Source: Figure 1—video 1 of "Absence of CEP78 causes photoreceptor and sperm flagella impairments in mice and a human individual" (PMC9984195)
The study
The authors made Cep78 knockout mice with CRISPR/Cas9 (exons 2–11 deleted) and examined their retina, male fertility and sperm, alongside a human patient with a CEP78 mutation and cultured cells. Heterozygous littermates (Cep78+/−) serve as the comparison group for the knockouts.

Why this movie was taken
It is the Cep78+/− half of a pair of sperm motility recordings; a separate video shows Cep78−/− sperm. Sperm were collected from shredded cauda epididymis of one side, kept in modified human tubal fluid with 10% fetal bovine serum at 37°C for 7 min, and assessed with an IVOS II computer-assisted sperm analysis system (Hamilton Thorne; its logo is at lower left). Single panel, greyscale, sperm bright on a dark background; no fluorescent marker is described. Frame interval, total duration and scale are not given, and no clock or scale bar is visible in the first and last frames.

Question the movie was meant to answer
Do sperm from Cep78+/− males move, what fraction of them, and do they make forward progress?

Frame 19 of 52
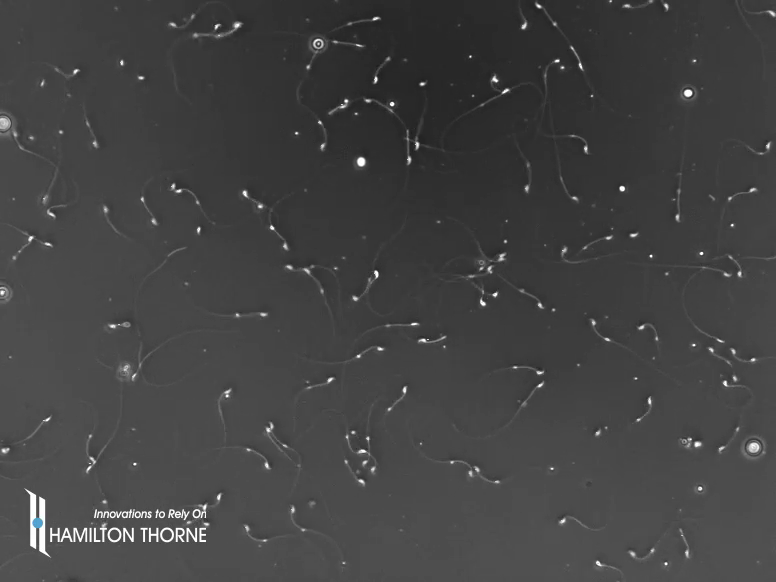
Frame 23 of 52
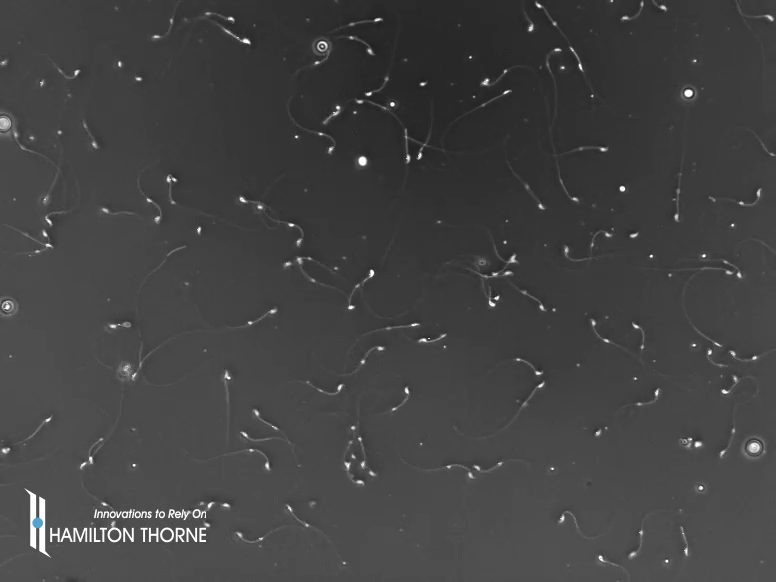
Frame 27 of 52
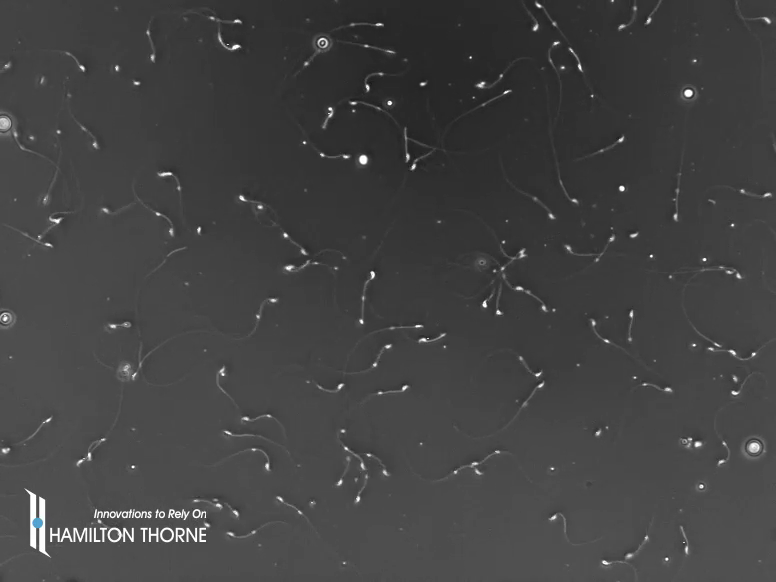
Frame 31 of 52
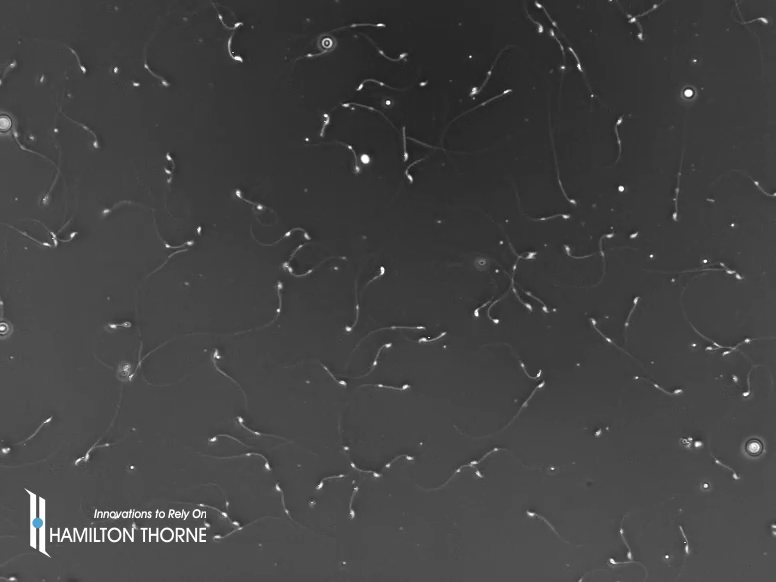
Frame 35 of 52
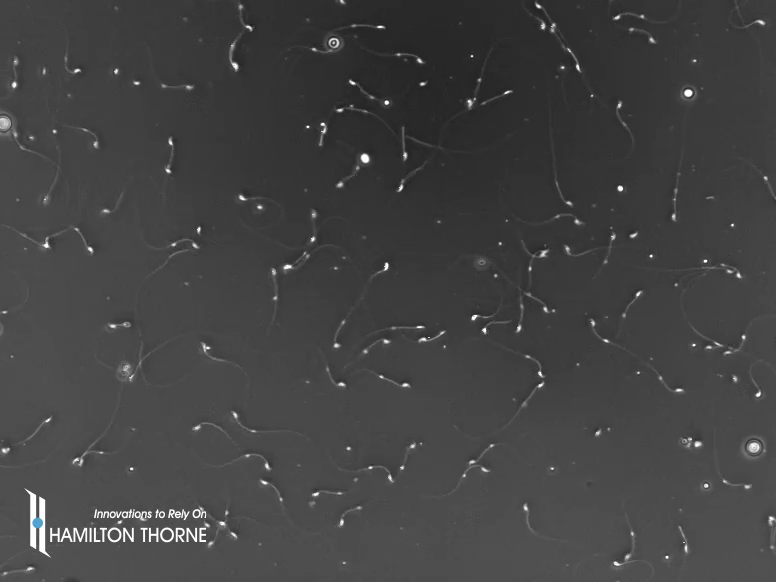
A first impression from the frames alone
The hairpin sperm seems to swim along a tight arc, with its free shaft end leading, instead of drifting passively. Seen: its short bright shaft points left, then down, then right. The cell moves left, then down, then right in the same order, so heading and shaft direction turn together through roughly half a circle while the fold never opens. A passive cell in a flow or dragged by a neighbour need not keep its axis aligned with its path. Established: sperm folded at the midpiece-principal piece junction can swim with the bend leading while the principal piece beats behind. Inference: the axoneme distal to the fold still works, so this is probably a mechanical or osmotic defect, not a motor failure. This weakens the earlier note that it was probably pushed or dragged. The faint trailing flagellum is not resolved.

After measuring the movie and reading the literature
A folded sperm swims with its bend leading
In a sample from a carrier mouse, one sperm folded double travels bend-first around a tight arc, apparently under its own power, and a second sperm that shows no beat in the part we could measure follows close behind as if towed.

Mouse sperm have a head, a midpiece packed with mitochondria, and a long, thin principal piece. In this recording from a Cep78+/- male, one sperm is bent double. The first reader thought that it swims with the free end of its shaft in front.

The test that would settle this, measuring the beat of its own tail, could not be done: three attempts failed. By eye, after filtering, a faint tail trails from the rear and changes shape. The rest is indirect. Over frames 10-52 the shaft turned about 140 degrees and stayed within 5 degrees of the direction of travel on average, on an arc of 27 px radius. It rocks by 9-14 degrees, against about 1 degree in near-static cells and 3-10 degrees in three other swimmers. A nearby speck drifts elsewhere, so flow is not carrying it. Alignment alone would not exclude a push from behind.

The likely pusher is the C-shaped neighbour, and it shows no measurable beat. Its midpiece is almost as still as that of stuck cells, and the first 34 px of its tail sway by 0.6-1.4 px, like static cells (0.5-2.0) and unlike swimmers (2.5-9.3). Yet it travels 73 px, about 15 frames behind on nearly the same path for much of the movie. Their speeds correlate at 0.61. Towing by the folded cell is my preferred reading for this one pair. Against it, the correlation is marginally best with the follower one frame ahead, its path departs late, and its far tail was not traced.

The shaft is about half the length and 2.3 times the brightness of the one midpiece used for comparison. A midpiece folded in its middle would give this, but other anatomies remain possible. Why it folded is untested; the osmotic idea has no evidence here.

It is one cell. The knockout movie has no moving sperm to compare, and 16 frames of the patient movie show no such swimmer. The passages read from the paper count 1.73% angulated heterozygous sperm but do not say how they move; Figures 3, 4 and 6 do not show it.

The behaviour itself is known. Hairpin sperm of Odf4 mutants go backward with still midpieces and working principal pieces, and their normal controls have about 6% hairpins. Tethered mouse sperm swimming in pairs or trios are also known. What remains new is only the apparent towing of a quiet sperm by a folded one.

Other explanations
Pushed by the C cell: about 10%. For: constant closeness, correlated speed, the C cell leading by one frame. Against: no beat in its midpiece (1.3-1.6 degrees) or in the first 34 px of its tail. Its far tail is untested.
Dragged by another sperm: about 3%. No filament attached at the leading tip was seen while neighbours came and went; early frames 1-9 are a crowded cluster.
Bulk flow: under 2%. Specks move otherwise.
Both cells swimming independently on similar arcs: counted against towing, about 20% for that part.
Different anatomy (head bent at the neck, fold at the annulus, head-droplet overlap): about 25%; it would not change the swimming. The double brightness uses one reference midpiece.
Splice: only frames 1-2 are duplicates.

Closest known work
Nearest: PMC9941515 (opened). Odf4-/- mouse hairpin sperm progress backward with immotile midpieces and motile principal pieces; Odf4+/+ males have 6.3% hairpins. Same: folded sperm, working distal tail, movement opposite to the head. Differs: a mutant population there, one heterozygous cell here; fold apparently mid-midpiece; a tight arc.
PMC5095606 (opened): Slc22a14-/- hairpins at the midpiece-principal piece boundary; hypotonic medium makes hairpins in wild type. Gives a possible cause, untested here.
PMC2894780 (opened): Odf2 chimaeras, bent-tail sperm with abnormal motility in a movie that I did not see.
PMC10875271 (opened): Tmem225 knockout, V-shaped and hairpin sperm, little movement.
PMC4354980 (opened): mouse sperm tethered in duos and trios, usually by the head; non-rolling sperm swim circles.
PMC10453820 and PMC11094962: abstracts only.
Left as new: only the apparent towing of a non-beating sperm by a folded one, not found in 8 searches.

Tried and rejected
The folded cell's tail beat: kymographs and a ridge tracer (negative signal in all 43 frames) failed, although the same tracer followed the tails of the C cell, 3 swimmers (12-18 of 18 frames) and 2 static cells. Early normal-swimmer tracks lost at once; first automatic pairing returned mostly logo pixels. My earlier comparison with '6 moving tracks' is withdrawn: it included the folded and C cells, leaving 3. Speck tracking was partly lost. No conversion to Hz or micrometres is possible.

